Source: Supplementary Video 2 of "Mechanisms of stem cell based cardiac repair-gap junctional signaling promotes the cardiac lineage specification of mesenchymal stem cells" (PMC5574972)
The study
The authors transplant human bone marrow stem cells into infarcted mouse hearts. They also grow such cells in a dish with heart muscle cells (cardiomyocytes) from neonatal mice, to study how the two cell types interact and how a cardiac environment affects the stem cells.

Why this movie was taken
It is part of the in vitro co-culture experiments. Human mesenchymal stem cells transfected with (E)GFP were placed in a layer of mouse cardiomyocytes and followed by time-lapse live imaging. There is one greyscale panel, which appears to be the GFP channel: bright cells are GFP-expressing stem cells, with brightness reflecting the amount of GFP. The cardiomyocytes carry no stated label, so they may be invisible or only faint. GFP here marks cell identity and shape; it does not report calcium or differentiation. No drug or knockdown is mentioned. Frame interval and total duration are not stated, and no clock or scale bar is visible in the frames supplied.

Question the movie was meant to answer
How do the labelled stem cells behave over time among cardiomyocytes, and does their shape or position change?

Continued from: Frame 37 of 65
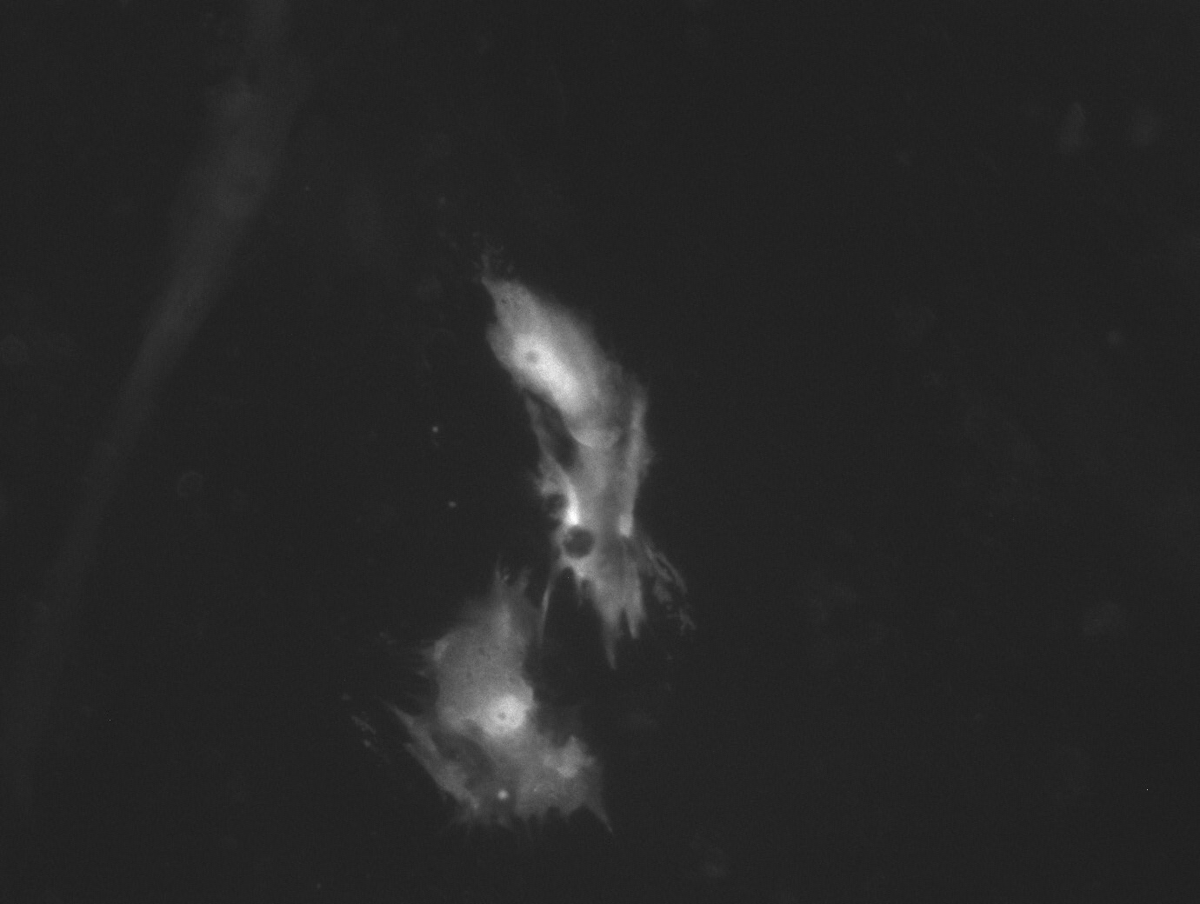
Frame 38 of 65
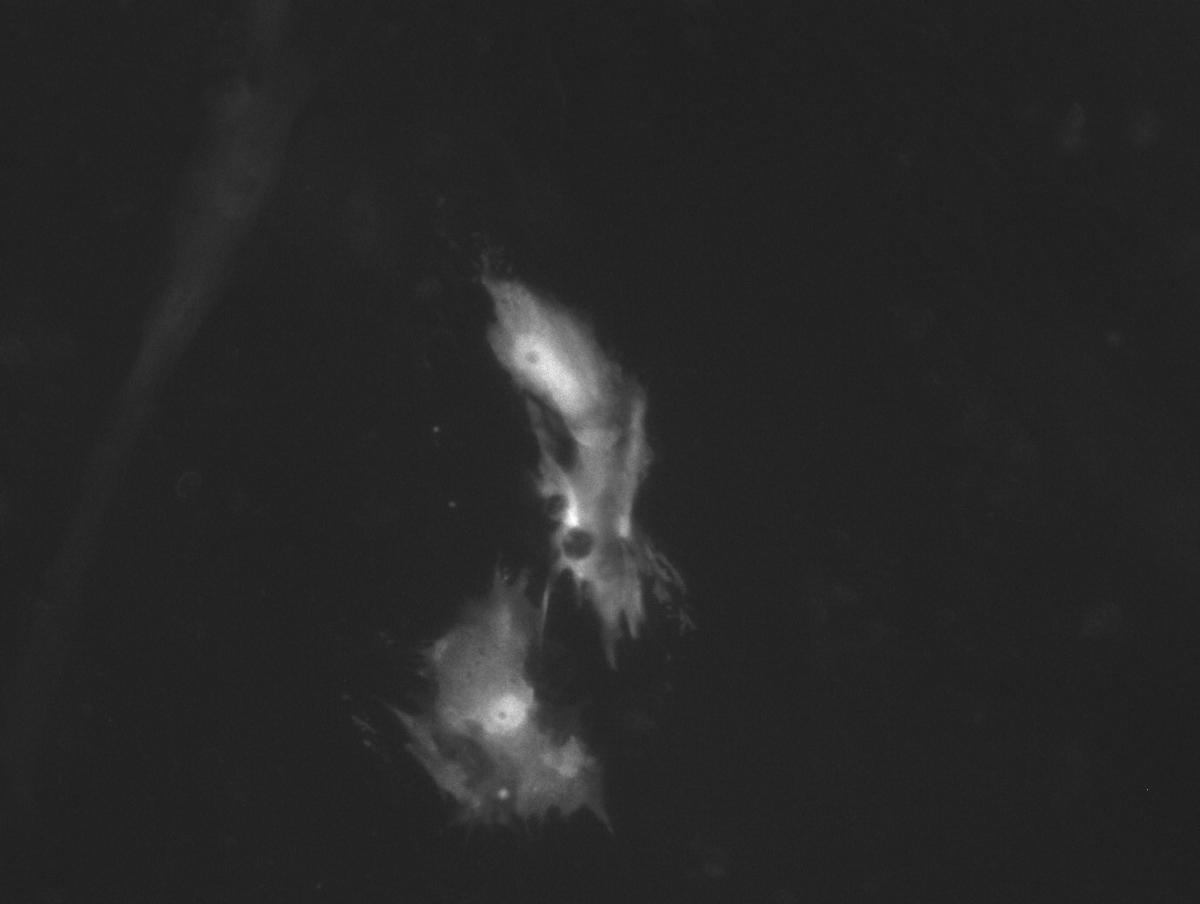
The stem cells are caught at the height of a pull, the strongest so far. The middle of the upper group and its round hole move toward the lower cell by about a twenty-fifth of the hole's diameter, and the lower end of the outer strip swings inward by roughly a sixth of its width and becomes slimmer. The lower cell's nucleus moves toward the upper group, and the dim cell shifts toward both at the same moment. The tapered tips and outlying strands hold, so the deformation is spread over the middle of the cells between firm adhesions.

The margin around the smaller GFP-poor area travels with the pull. Its rim may look a little more complete in this frame, but with the whole region displaced this is not evidence that the cell is wrapping or engulfing an object; a lasting closure would be needed for that.

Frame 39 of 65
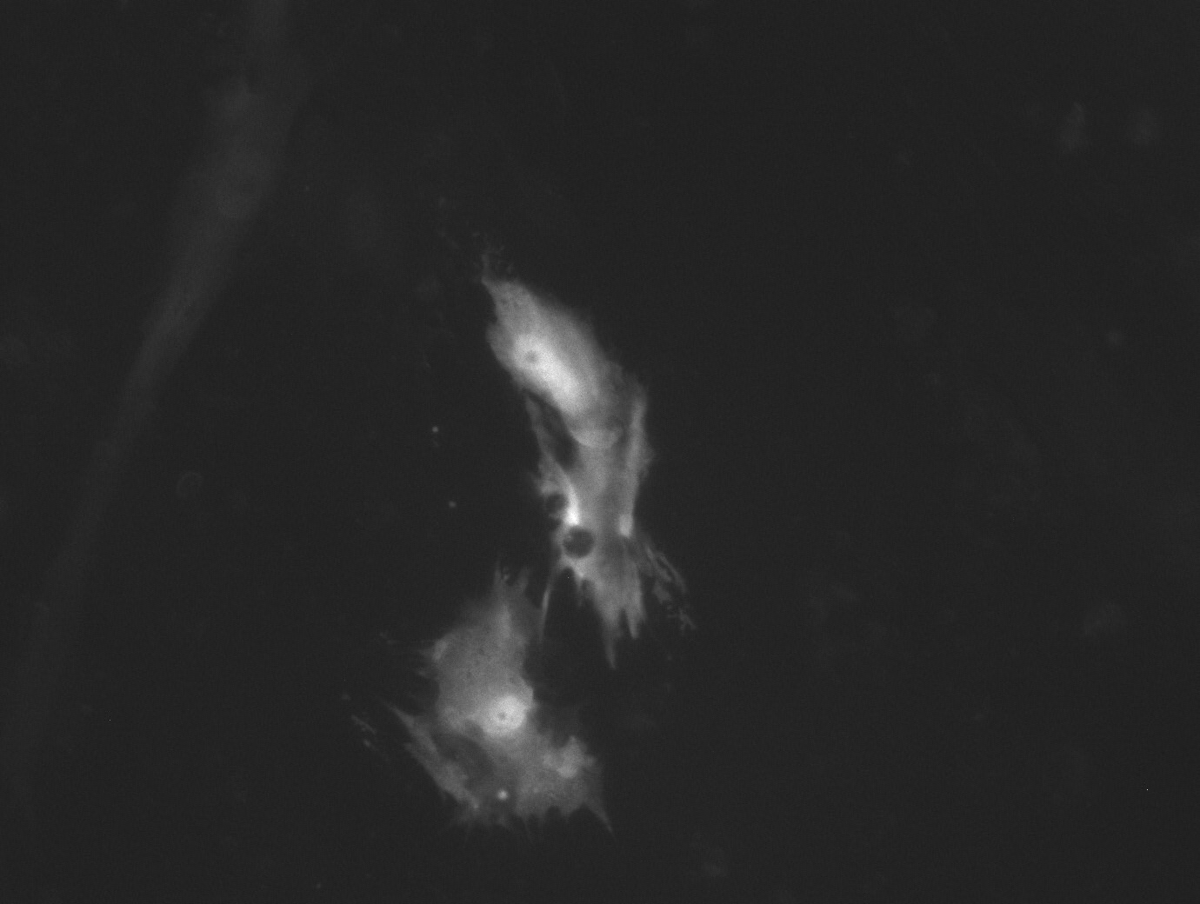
The stem cells recoil within one interval. The middle of the upper group, its hole and the margin around the smaller GFP-poor area move back, the outer strip's lower end swings outward and broadens, and the lower cell's nucleus returns. The dim cell also moves back at the same time. So quick and complete a recovery, with no change at the tapered tips, is what elastic recoil would give when a pull is released, and it is unlike protrusion or rear release during crawling.

The GFP rim around the smaller area has not closed or thickened now that the region is back in place, so there is no sign of engulfment. The slightly uneven signal inside the larger hole probably comes from thin cytoplasm above or below it. Neither GFP-poor area has grown, shrunk or moved into the cell.

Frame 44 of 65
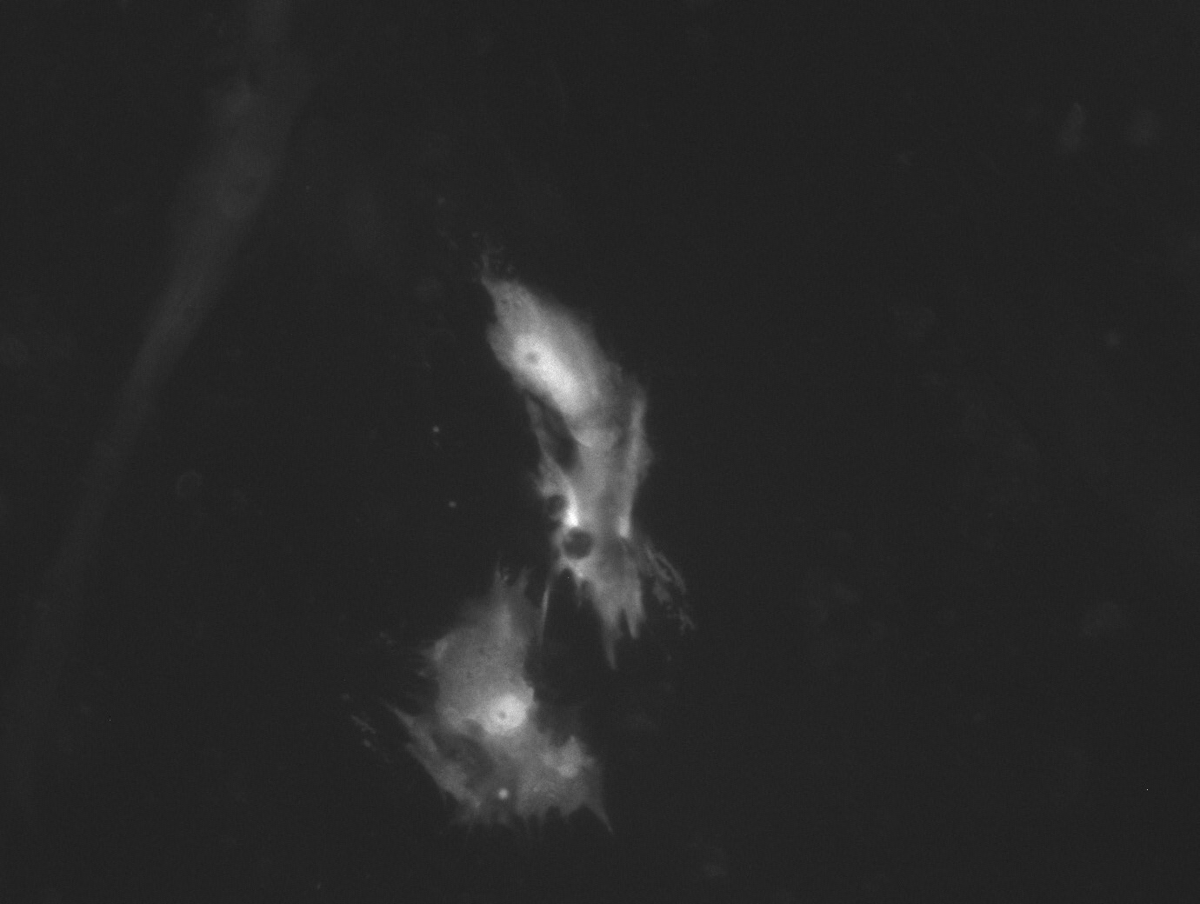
The stem cells are tugged twice more, at frame 41 and again at frame 44, with a return to rest by frame 43. In the current frame the middle of the upper group is strongly displaced toward the lower cell and the lower end of its outer strip is slim and drawn inward. That slim form is the pulled state, not cytoplasm being withdrawn and not a focus change. The lower cell's nucleus moves toward the upper group at the same time, and the dim cell again shifts with them.

The recent pulls come about three frames apart and have similar strength, more regular than in the early frames. This fits a rhythmic source such as a beating neighbour, although the true rate could be faster than the sampling can follow.

The smaller GFP-poor area has neither shrunk nor moved into the cell, and its rim has not closed, so engulfment remains unsupported. The cell margin more probably rests in a stable curve around an unlabelled object and is carried along with each pull.

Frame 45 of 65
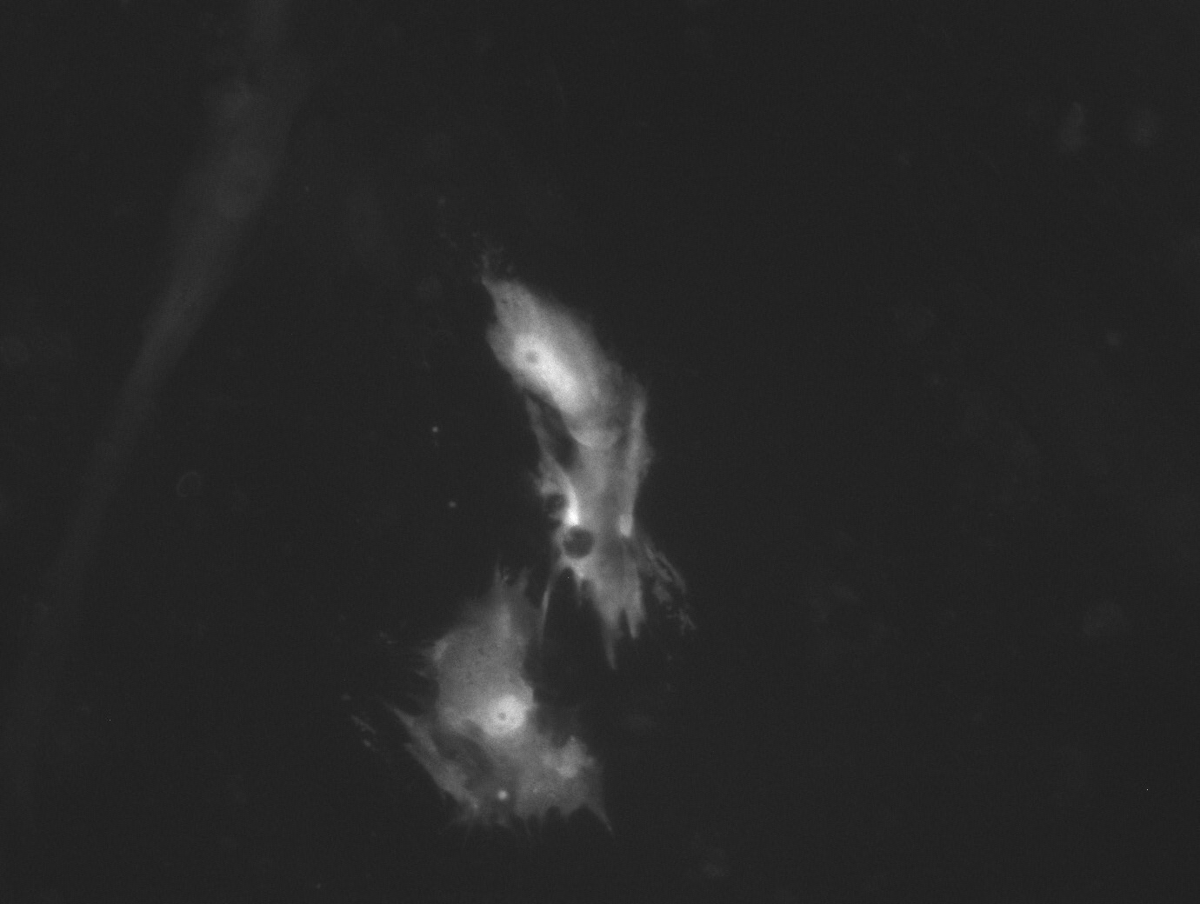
The stem cells have recoiled from the pull at frame 44. The hole and the middle of the upper group move back away from the lower cell, the outer strip's lower end is short, broad and further out again, and the lower cell's nucleus returns in the opposite direction. The blunt strip and slightly higher hole therefore mark the relaxed state; the shortened look is not the contraction.

The tapered tips and the strands beyond the lower edge stay in place, so the adhesions at the ends have held through another cycle. A focus change would not move the two groups in opposite directions, with their ends fixed, and reverse them together.

The source is still not visible. An unlabelled beating cardiomyocyte under or between the groups is the likeliest, because the separate dim cell moves in step, but contraction by the stem cells themselves is not excluded. The rim around the smaller GFP-poor area shows no closure.

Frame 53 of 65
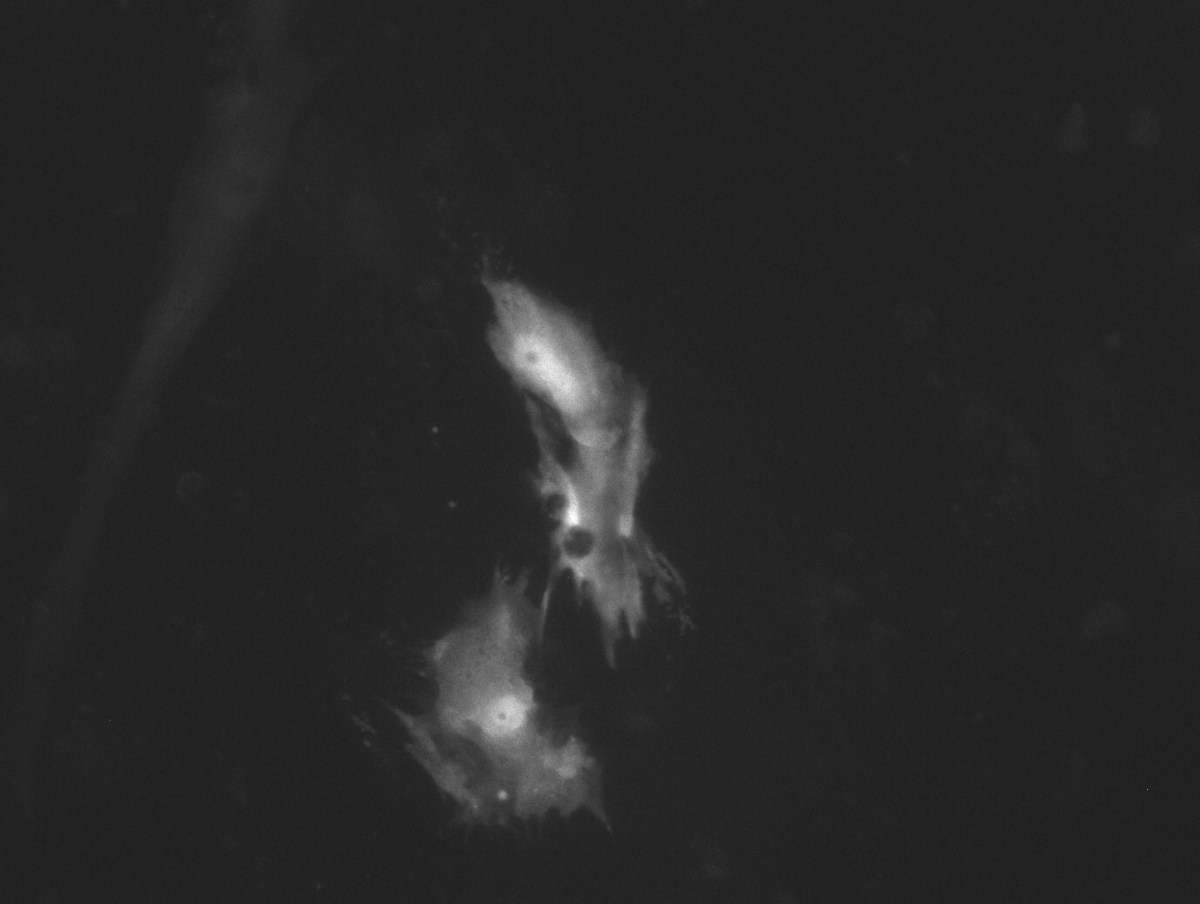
The stem cells go on being tugged, more weakly in these eight intervals, with the upper group displaced at frames 48 and 52 and near rest at 46, 49, 50 and 53. Comparing only the current frame with the previous note's would miss this, because both catch the resting state. The pulls are now about four frames apart. Weaker peaks may be real, or the camera may have missed the height of each beat.

Across the pulls so far, faint unlabelled outlines on the far side of the upper group shift in the direction opposite to the dim cell, so both sides of the field move inward together. Stage movement would shift everything one way. A contracting sheet of unlabelled cells could do this, with the bright stem cells carried in it.

The pulls leave no lasting displacement: both nuclei, the tapered tips and the process toward the lower cell return to the same places, so the adhesions are still holding the cells' shape.

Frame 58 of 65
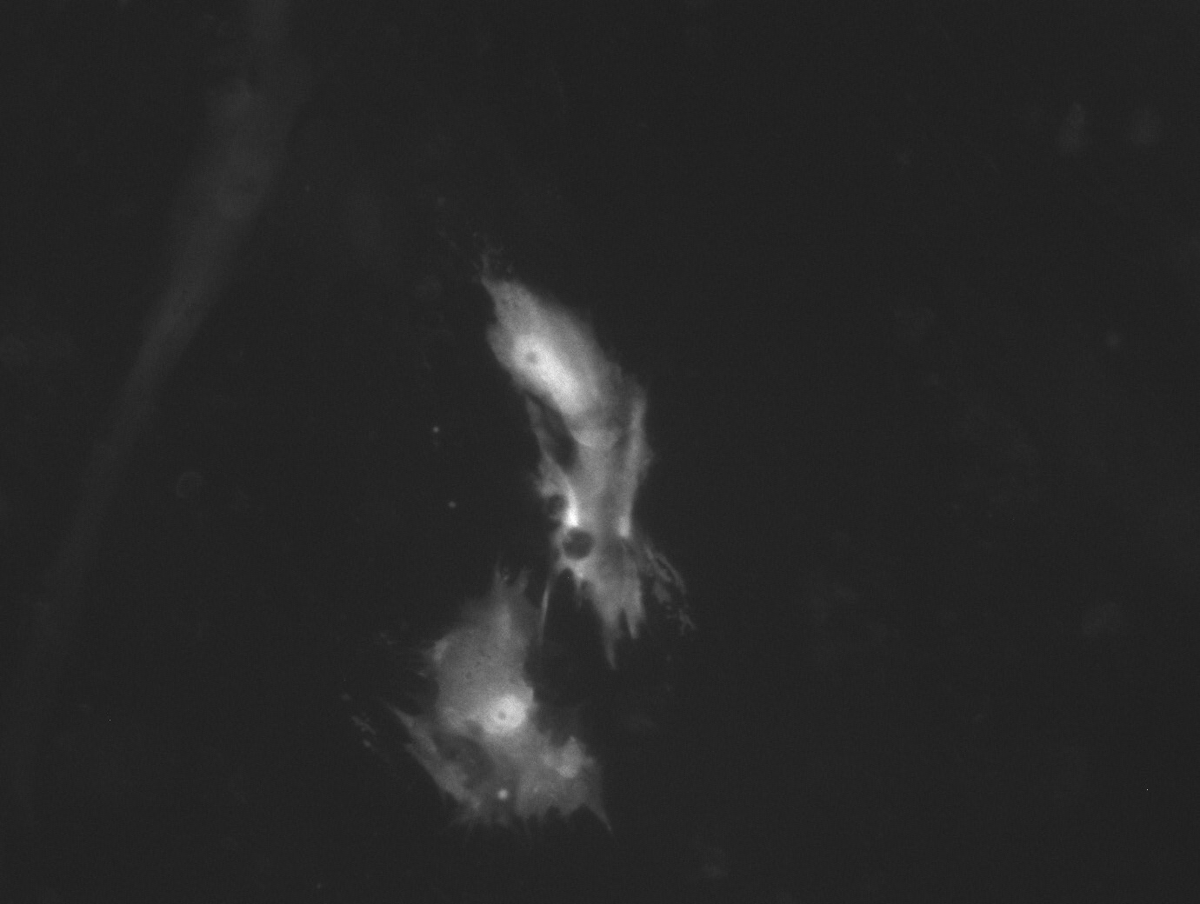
The stem cells are in the middle of another strong pull. After a weaker excursion at frames 54 and 55 and a return at 56, the upper group is again displaced toward the lower cell, its outer strip's end slim and drawn inward, while the lower cell's nucleus moves toward it. The tapered tips hold, so the ends stay anchored. The strength returns close to that of the pull at frame 44, so the weaker pulls in between do not mark a steady decline.

The broad upper part of the lower cell contains small GFP-poor specks, probably vesicles or other organelles that exclude soluble GFP. They are too faint to track individually, so transport inside the cell cannot be judged.

What is absent is net spreading or migration. The repeated deformation shows that the stem cells are mechanically part of a moving layer, but it cannot show whether the cardiomyocytes restrain, stimulate or electrically excite them.

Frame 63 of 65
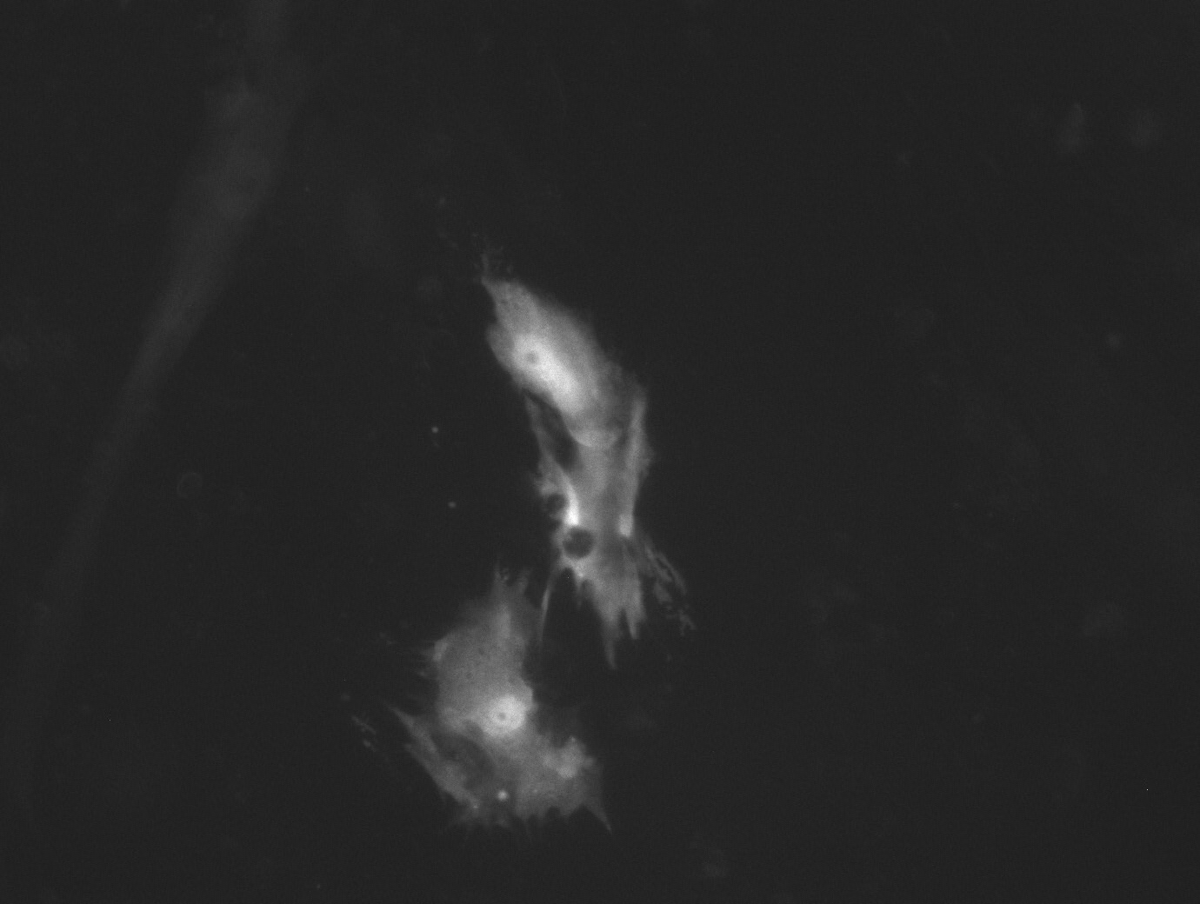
The stem cells have relaxed again. Over this interval they rest at frames 59 and 60, are pulled at frame 62, and are back near rest in the current frame, where the outer strip's lower end is short and blunt and the hole slightly higher, as at frame 45. The slim, inward form at frame 62 is the pulled state. The lower cell's nucleus mirrors each step.

The tapered tips and outlying strands stay put while the two groups move in opposite directions, which argues against stage drift or a general focus change. An unlabelled cardiomyocyte beating under or between the groups would draw them together and let them recoil between firm adhesions. Contraction by the stem cells themselves would look similar, but would not so readily explain why the separate dim cell moves at the same moments.

The deformation reverses each time, leaving no net migration. It shows mechanical pulling, and does not show electrical coupling or cardiac differentiation.

